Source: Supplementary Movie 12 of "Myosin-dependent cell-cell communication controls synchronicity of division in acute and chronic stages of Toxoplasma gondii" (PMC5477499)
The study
The authors examine the parasite's myosin motors and use photobleaching (FRAP) to test whether parasites sharing one vacuole or cyst exchange soluble material.

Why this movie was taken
It covers the bradyzoite (cyst-forming) stage in culture. Wild-type type II ME49 parasites stably expressing soluble GFP (green) were switched from tachyzoites to bradyzoites in alkaline medium. Five separate recordings, each of a different cyst, sit side by side, labelled from left to right in vitro cyst day 2, 4, 6, 8 and 10 after differentiation. One parasite per vacuole was bleached with a 488 nm laser; the numbered coloured boxes in the opening frame mark measured areas, and red outlines presumably mark the bleached one, as in the paper's figures. The general protocol is three images, two bleaches, then an image every 5 or 10 s. A clock, apparently min:s, reads 06:00 at the end; the three left panels are black by then. Playback 2 frames per second; no scale bar seen.

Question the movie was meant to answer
What happens to GFP fluorescence in the bleached parasite and the other parasites of the same cyst, at each day of differentiation?

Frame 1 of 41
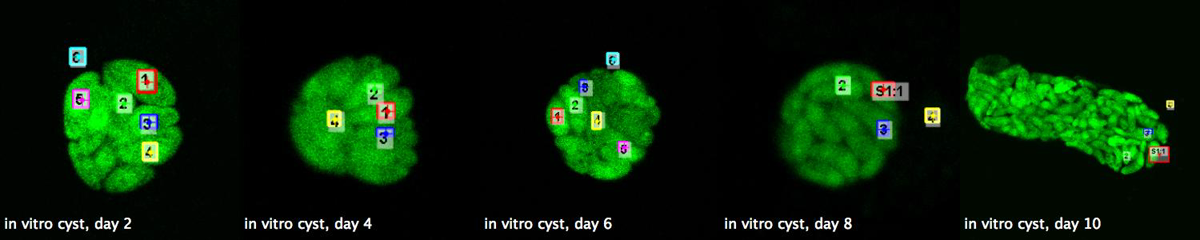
Five vacuoles of *Toxoplasma* parasites, each a separate cyst at days 2 to 10 of differentiation, sit at their pre-bleach baseline. Every parasite makes its own soluble GFP, which diffuses through its cytosol. In the tachyzoite stage, parasites divide by building two daughters inside a mother, and the progeny stay joined at their basal ends around a residual body; other work shows that actin and myosins I and J support these links, which let soluble proteins pass between parasites and help keep their divisions in step (PMC5375643, PMC6372287). Alkaline stress pushes them toward the slower-growing bradyzoite, whose vacuole matures into a walled cyst.

Bleaching one parasite tests whether those links persist. If its cytosol is continuous with its neighbours', its GFP should recover while theirs declines; if it is sealed off, it should stay dark, because new synthesis is too slow to help: wholly bleached tachyzoite vacuoles stay dark for at least 3 min (PMC6372287).

For now GFP fills the parasites in all five cysts, except for a broad oval at one end of the day 10 cyst, far from the marked target, which is already much fainter than the rest. At day 2, plump parasites press together as rounded lobes separated by narrow clefts, a rosette-like packing that fits shared basal attachment but does not prove it. The day 10 cyst is elongated and crowded with many separately outlined parasites lying at varied angles, so they may be less directly linked.

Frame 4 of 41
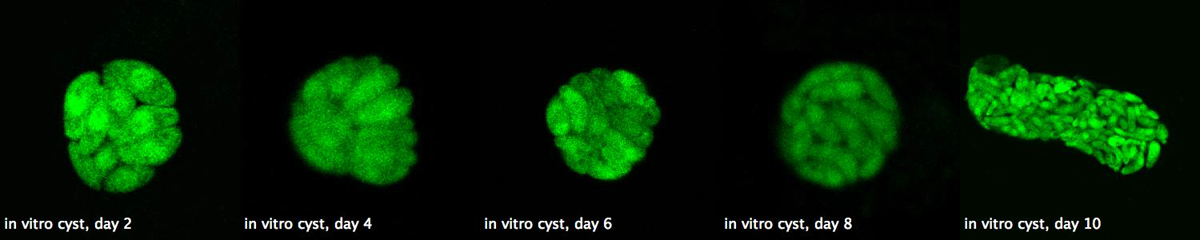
The parasites are still at baseline: no target has lost its GFP, so exchange between them has not yet been tested. With the region markers gone, the marked parasites are as bright as before in all five cysts. Slight intensity shifts are no larger than frame-to-frame flicker.

The unobscured view refines the earlier note. At day 2, GFP is concentrated in a rounded patch within several parasites, including the marked one. These are probably nuclei: free GFP is small enough to pass through nuclear pores, while organelles exclude it from much of the surrounding cytoplasm. Each parasite's soluble pool would then span cytosol and nucleus.

At day 4, elongated parasites fan outward from a common interior, fitting shared basal attachment. At day 8 they lie at varied angles without an obvious common centre, suggesting looser organisation. Parasites at day 6 differ in brightness, which could reflect separate GFP pools or merely different depths in the optical section.

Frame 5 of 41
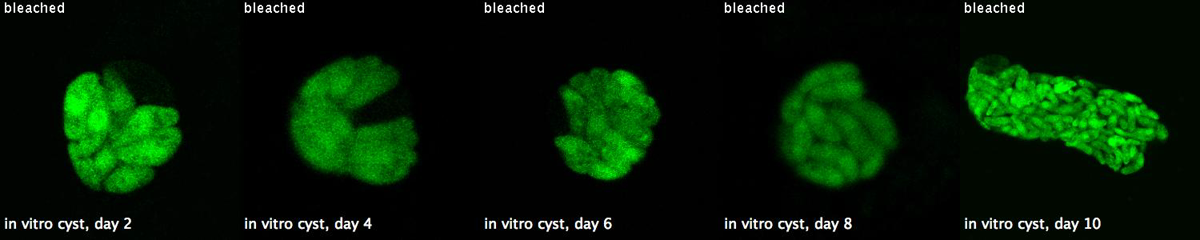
The laser has now destroyed GFP fluorescence in one parasite per cyst, leaving less than a tenth of its starting signal and setting up the gradient that tests for exchange. At days 2, 4, 6 and 8 the target is almost black while most of its neighbours still glow; at day 10 a slender parasite lying slightly apart at one end is lost. The parasites themselves presumably remain in place, since bleaching damages the fluorophore, and a faint outline persists at day 2.

At days 2, 4 and 6, one adjoining parasite has also dropped, by about 30%, 40% and 50% relative to the rest of its cyst. It may have lost GFP into the bleached cell during the pulses, but stray laser light could do the same. Stray light probably explains the day 10 case, where a thin parasite against the target is about half as bright, with a milder loss in others close by. No single partner stands out at day 8, where the whole cyst dips together for this one frame.

At day 4 the dark parasite forms a wedge whose narrow end reaches the shared interior, where a basal connection could lie. Its sharp flanks show that GFP does not leak freely across the sides, so refilling would need a restricted passage. Recovery cannot yet be judged in any cyst.

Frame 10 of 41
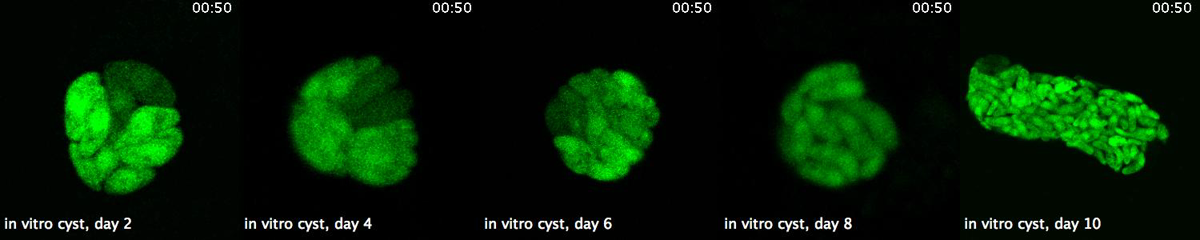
GFP is now flowing into the bleached parasites at days 2, 4 and 6, so at these stages at least some parasites still share cytosol. At day 2 the refill comes from one partner: by 50 s the target has risen from 8% to nearly 40% of its starting level while the adjoining parasite has fallen from about 70% to under 50%, most of it in the first 30 s. Fluorophore reactivation would not drain a neighbour this way. The other day 2 parasites stay bright although they press against the pair, so contact is not enough. The pair are probably sisters joined by an open basal link, or perhaps not yet fully divided.

Days 4 and 6 behave the same way. The targets climb to about 30%, and in each cyst the one neighbour that had already dimmed keeps losing GFP after the laser has stopped, falling to about 40%. This favours loss through a connection over stray bleaching alone; the neighbour on the other flank of the day 4 wedge stays bright, as does the rest of the day 6 cyst. Exchange is about equally fast in all three, slowing with a time constant near 20 to 25 s. The bleached parasites at days 8 and 10 show no clear recovery by 50 s, suggesting they are sealed off or exchange much more slowly.

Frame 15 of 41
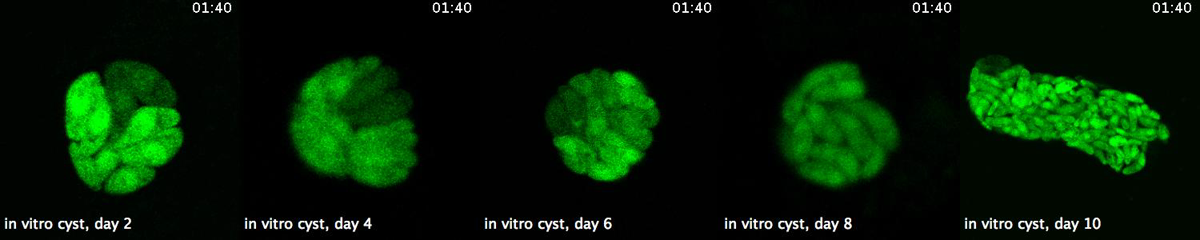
The bleached parasites and their partners have now reached equilibrium, because with no gradient left between them there is no net GFP flow. The day 2 pair converges by about 80 s, both members holding just over 40% of their starting signal. Each shows a faint central patch, probably its nucleus, so the shared GFP seems to have entered both nuclei, as expected for a small soluble protein.

The pair still sits far below the bright parasites pressed against it. Its final level is close to the average its two members had just after the bleach, as expected if two similar-sized cells share one closed pool and nothing else feeds it on this timescale.

At days 4 and 6, the target and its one dimmed neighbour have also levelled off at similar fractions, roughly 35 to 40% of their start, with every other parasite unchanged. So these too look like two-cell pools that have evened out, rather than a wide network still trickling GFP through narrow links. In tachyzoites lacking the actin regulator CAP, rapid exchange is likewise limited to close pairs (PMC6785269). The day 8 and day 10 targets still show no clear refill, strengthening the case that they are isolated, although one parasite per cyst cannot represent the whole stage.

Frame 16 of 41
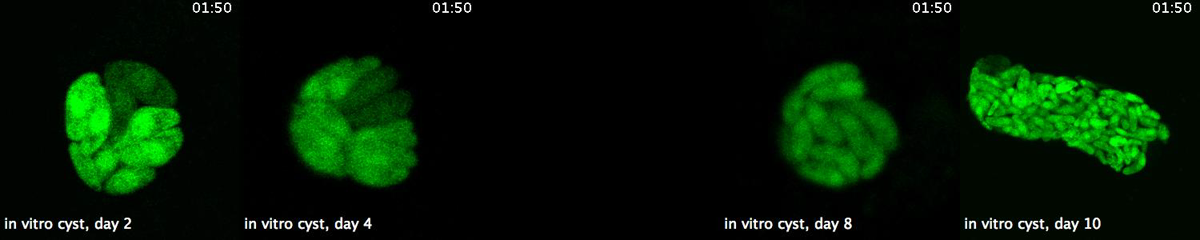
The parasites show no new GFP exchange over these 10 s. The day 6 recording has simply ended: its label and clock vanish along with the cyst, so this is not lysis, egress or loss of GFP.

The last day 6 view, at 1:40, therefore sets the limit of what that cyst can tell us. The bleached parasite and its inner neighbour were both dim, at similar fractions of their starting signal, while the other parasites had kept theirs. GFP had not evened out through the whole group, and the pair had been level for about 30 s, so a small closed pool explains this better than slow filling from the rest. The missing minutes could have shown whether a much slower leak exists.

In the other four cysts the pattern holds. The day 2 pair stays evenly dim beside bright neighbours, the day 4 pair keeps its contrast, and the day 8 and day 10 targets remain dark, as expected if these parasites lack an open connection.

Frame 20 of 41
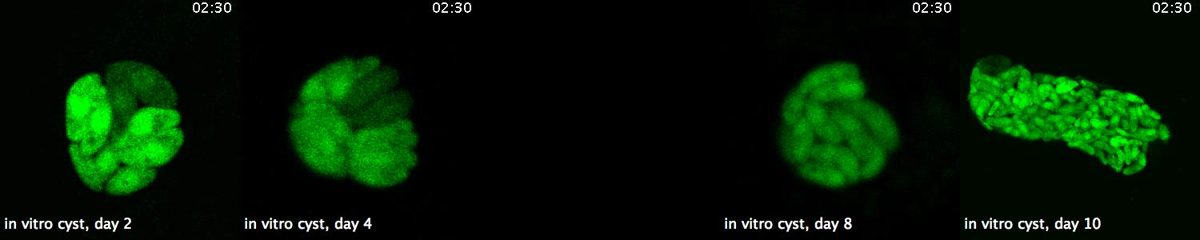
The parasites show no clear net GFP exchange over these 40 s. The day 2 pair stays evenly dim beside its bright neighbours, long after its own exchange had finished in little more than a minute. Any route from the pair to the rest must therefore be closed or far slower, and new GFP synthesis adds nothing visible on this timescale.

At day 4, the dim pair also keeps its contrast with the parasites on both flanks, so a small, nearly equilibrated pool is more likely than continuing exchange with the whole group.

The day 8 target shows no visible refill. At day 10, the place of the bleached slender parasite stays almost at background, and the thin neighbour beside it, left half bright by the laser, neither fades further nor feeds it. A steep difference standing between two touching parasites for two and a half minutes is what separate cytosols would give.

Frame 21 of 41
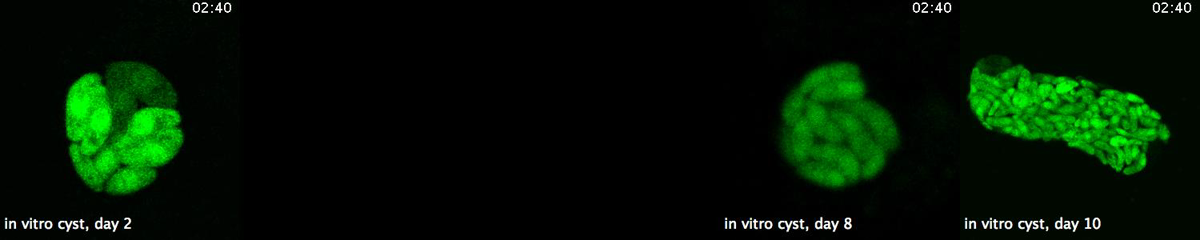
The parasites show no new GFP exchange over these 10 s. The day 4 recording has ended, with its label and clock gone too, so the cyst has not lost its GFP or released its parasites.

Its last view, at 2:30, supports a small shared pool. The two most obvious dim parasites lie side by side, are almost equally faint and narrow toward the same interior point. A dark cleft separates them there, so any link is probably basal and too small, or out of the optical plane, to be seen. With little gradient left between them, net flow would stop, as in the day 2 pair. Parasites on both flanks stayed much brighter, so GFP had not evened out across the cyst, though very slow leakage cannot be excluded.

The day 2 pair remains evenly dim, and the day 8 and day 10 targets still show no visible refill.

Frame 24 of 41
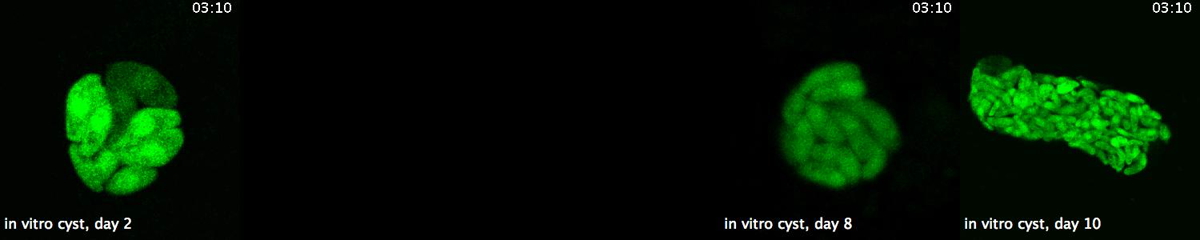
The parasites show no new net GFP exchange over these 30 s, and none visibly shifts position within its cyst, so the same cell contacts are still being tested. At day 2, the bleached parasite and its partner stay equally dim, each with a faint nuclear patch, while the parasites pressed against them remain bright.

The bright day 2 parasites show a similar arrangement: on each side of the dim pair, a lobe holds two bright patches, probably nuclei, with little visible cleft between them. These may be sister pairs like the bleached one, perhaps recently or incompletely divided. If so, the vacuole could be made of several small shared pools, but only one has been tested here.

At day 8, the gap left by the bleached parasite stays dark beside its glowing neighbours, and at day 10 the end where the slender target lies stays unfilled. By just over three minutes, even a link much slower than the day 2 one should have begun to show, so isolation of these two targets looks increasingly likely.

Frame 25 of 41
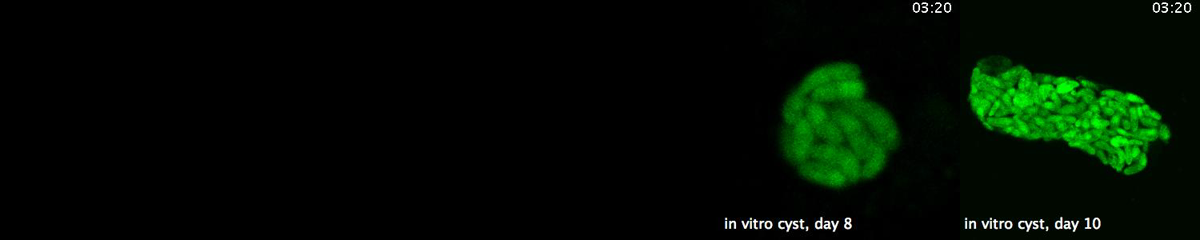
The parasites show no new GFP exchange over these 10 s. The day 2 recording has ended, its label and clock gone with the cyst, so the parasites have neither lysed nor left.

Its last view, at 3:10, shows the dim pair's GFP tapering inward between the bright lobes toward the middle of the vacuole, where a shared basal link would be expected, though no link is resolved. The pair's inner border with one bright lobe is blurred, probably because the cells overlap in depth. A leak there should have kept brightening the pair, yet it had held the same level for nearly two minutes. Day 2 therefore ends with rapid sharing in one pair and no detectable sharing with the rest.

Only the older cysts remain. The day 8 gap and the bleached place at the end of the day 10 cyst are still unfilled, although bright parasites surround or adjoin them.

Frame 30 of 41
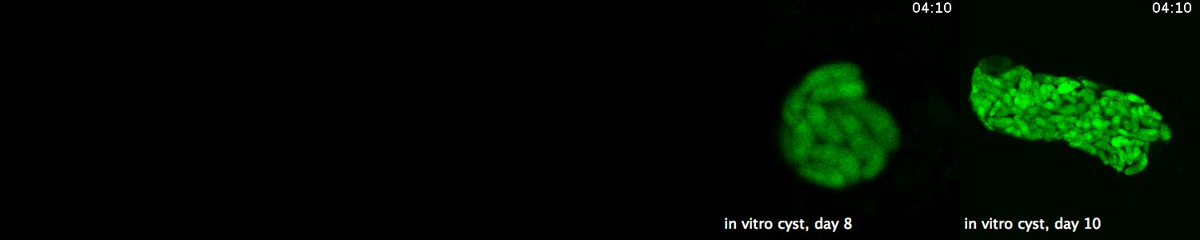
The bradyzoites in the two remaining cysts still show no net GFP exchange, now past four minutes. At day 8 the bleached parasite's place stays a dark notch in the cyst margin, and the parasites lining it neither dim nor move into it. At day 10 the bleached slender parasite stays almost invisible, and the thin half-bleached neighbour beside it holds its level, as do the brighter parasites around them, so none is visibly feeding it.

Because the day 10 target is so dark, this cyst cannot show whether the parasite is still intact; a laser-killed or ruptured cell would also fail to refill. Its neighbours keep their GFP and their places, which argues against wide damage to the cyst.

Elsewhere in the day 10 cyst, adjacent parasites keep their different brightnesses. Separate cytosols would do this, but so would differences in depth, so the bleached parasite remains the stronger evidence. The large faint oval at the far end, dim since before the bleach, also stays unchanged and says nothing about recovery.

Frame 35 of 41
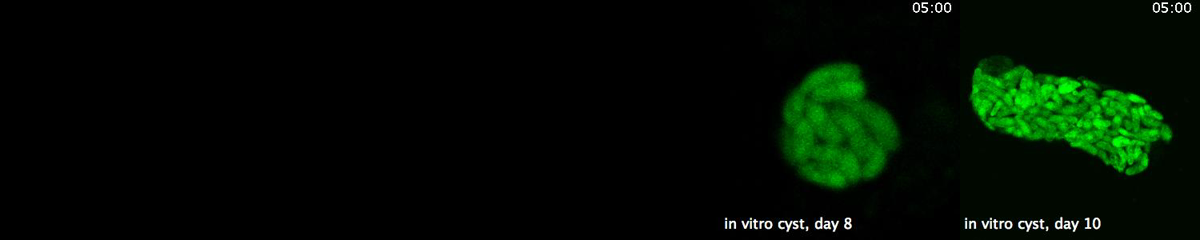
The bradyzoites at days 8 and 10 still show no net GFP exchange by five minutes, several times longer than the day 2 pair needed to equalise. GFP diffusion inside a cell is therefore unlikely to be what limits recovery; the barrier probably lies between cells.

At day 8, the parasite bordering the dark notch keeps a bright patch, probably its nucleus, right at the end facing the gap, so it is not visibly draining into the bleached cell. Small dark spaces between the parasites also stay free of GFP, as expected if each membrane holds its soluble pool in and the vacuole's lumen offers no route between them. Slight changes in these spaces look like focus drift rather than movement.

The dark place at the end of the day 10 cyst is unchanged too. One alternative remains: if the pulse also emptied a target's only connected partner, a tiny shared pool would look like isolation.

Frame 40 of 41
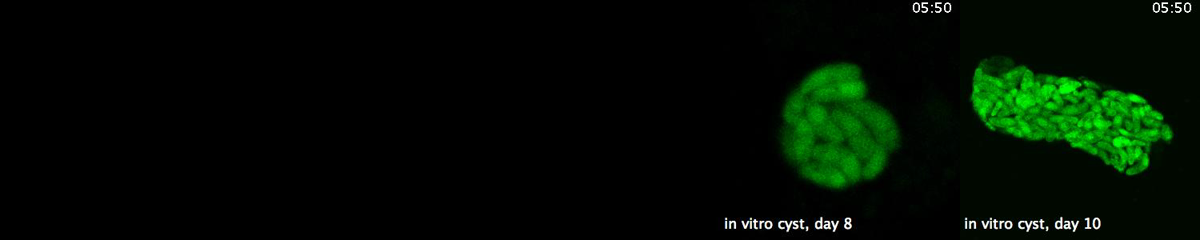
The bradyzoites at days 8 and 10 reach almost six minutes with no visible GFP exchange: the day 8 notch stays dark, and the place of the bleached day 10 parasite stays near background. The thin day 10 neighbour that the laser left half bright has kept its level as well, so GFP crosses between these two parasites too slowly to see, in either direction.

At day 8, the lobe above the notch holds two slender parasites side by side. The cleft between them is clearer in some frames than others, as slight changes of focus would cause; division would take hours. Both stay bright beside the gap.

Across these five cysts, sharing is seen at days 2, 4 and 6 but not at 8 or 10, consistent with links being lost as cysts mature. Other work describes parasites undergoing bradyzoite development as largely asynchronous (PMC5352832), as separate cytosols would allow. With one target area per cyst, this remains a suggestive trend.

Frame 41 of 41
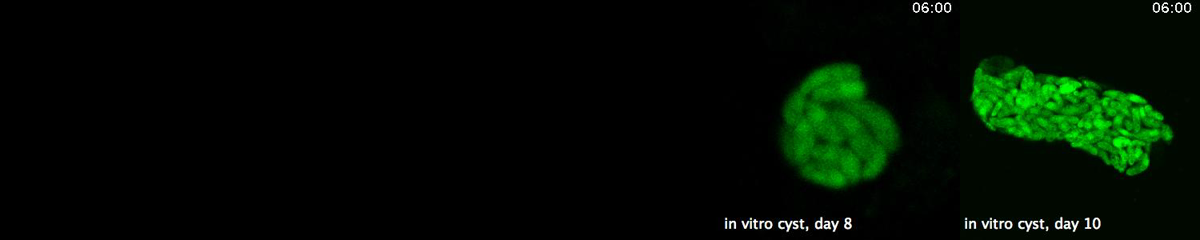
The bradyzoites at days 8 and 10 finish at six minutes with no visible GFP exchange: the day 8 notch is still dark, its bordering parasites are still bright, and the bleached parasite at the end of the day 10 cyst has not refilled. The two targets hold only a few per cent of their starting signal at most, a trace that stray light from bright neighbours could supply.

Six minutes without refill does not prove complete sealing, but any remaining route to the bright neighbours must be far slower than the day 2 link. Small metabolites or signals might still pass where GFP does not; this test cannot tell. Nor can it show how isolation arises. Links might break or close as the cyst matures, or later divisions might separate daughters fully. Following one cyst across days, with several targets bleached and actin or myosin labelled at the basal ends, could distinguish these.

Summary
Toxoplasma* parasites dividing inside one vacuole can stay joined at their basal ends; other work shows that such links pass soluble proteins (PMC6372287, PMC5375643). Here each parasite's GFP reports whether its cytosol is continuous with another's. After bleaching (frame 5, about 0:00), the day 2 target rose from under 10% to about 40% of its starting signal while one partner fell to the same level, largely by 0:50 and fully by about 1:20; the pair then stayed dim beside bright neighbours until its last view at 3:10. Days 4 and 6 did the same: the target and one neighbour evened out at roughly 35 to 40% of their start, and the rest of each cyst kept its GFP to the last views at 2:30 and 1:40. The day 8 target and the slender day 10 target, at one end of its cyst, stayed dark to 6:00.

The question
The movie answers for one target per cyst. Frames 5 to 15 show bleached parasites regaining GFP at days 2, 4 and 6, with one neighbour losing it and no detectable loss elsewhere. The pairs end near the average their two members had just after bleaching (the day 6 pair slightly above), as a closed two-cell pool would. At days 8 and 10, frames 6 to 41 show no visible refill and no continuing loss from neighbours. This fits connectivity being lost between days 6 and 8, but with one cyst per day and unequal recording lengths the timing is only suggestive. The study's other recordings agree with the direction: in a tachyzoite vacuole of this strain the target refills within about half a minute and contrast across the vacuole largely disappears, parasites lacking myosin I or J do not refill, and bleached parasites in a day 14 cyst and in brain cysts stay dark to 3:10.

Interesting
First, sharing at days 2, 4 and 6 is confined to two parasites. Links may be lost in a patchwork that leaves sister pairs connected longest; tachyzoites without the actin regulator CAP also exchange mainly in close pairs (PMC6785269). I am confident of the confinement, less so of kinship. Bleaching each parasite in turn, after live imaging of its divisions, would test this.

Second, the pairs exchange at similar speed on all three days, with a time constant near 20 to 25 s. A link that narrowed steadily with age should slow first, so loss may be abrupt, each link open and then closed. Images every 10 s from one pair per day make this tentative. Faster imaging of many pairs between days 5 and 8 would decide it.

Third, at day 10 a thin parasite touching the target was left half bright by the laser, and the two kept their very different levels for six minutes. That standing difference is good evidence for a barrier between them, although it cannot show that the target survived. A viability dye and a membrane marker would settle that. The large faint oval at the other end was dim before bleaching and is not evidence about recovery; it may be a low-expressing or dying parasite, or material out of focus.

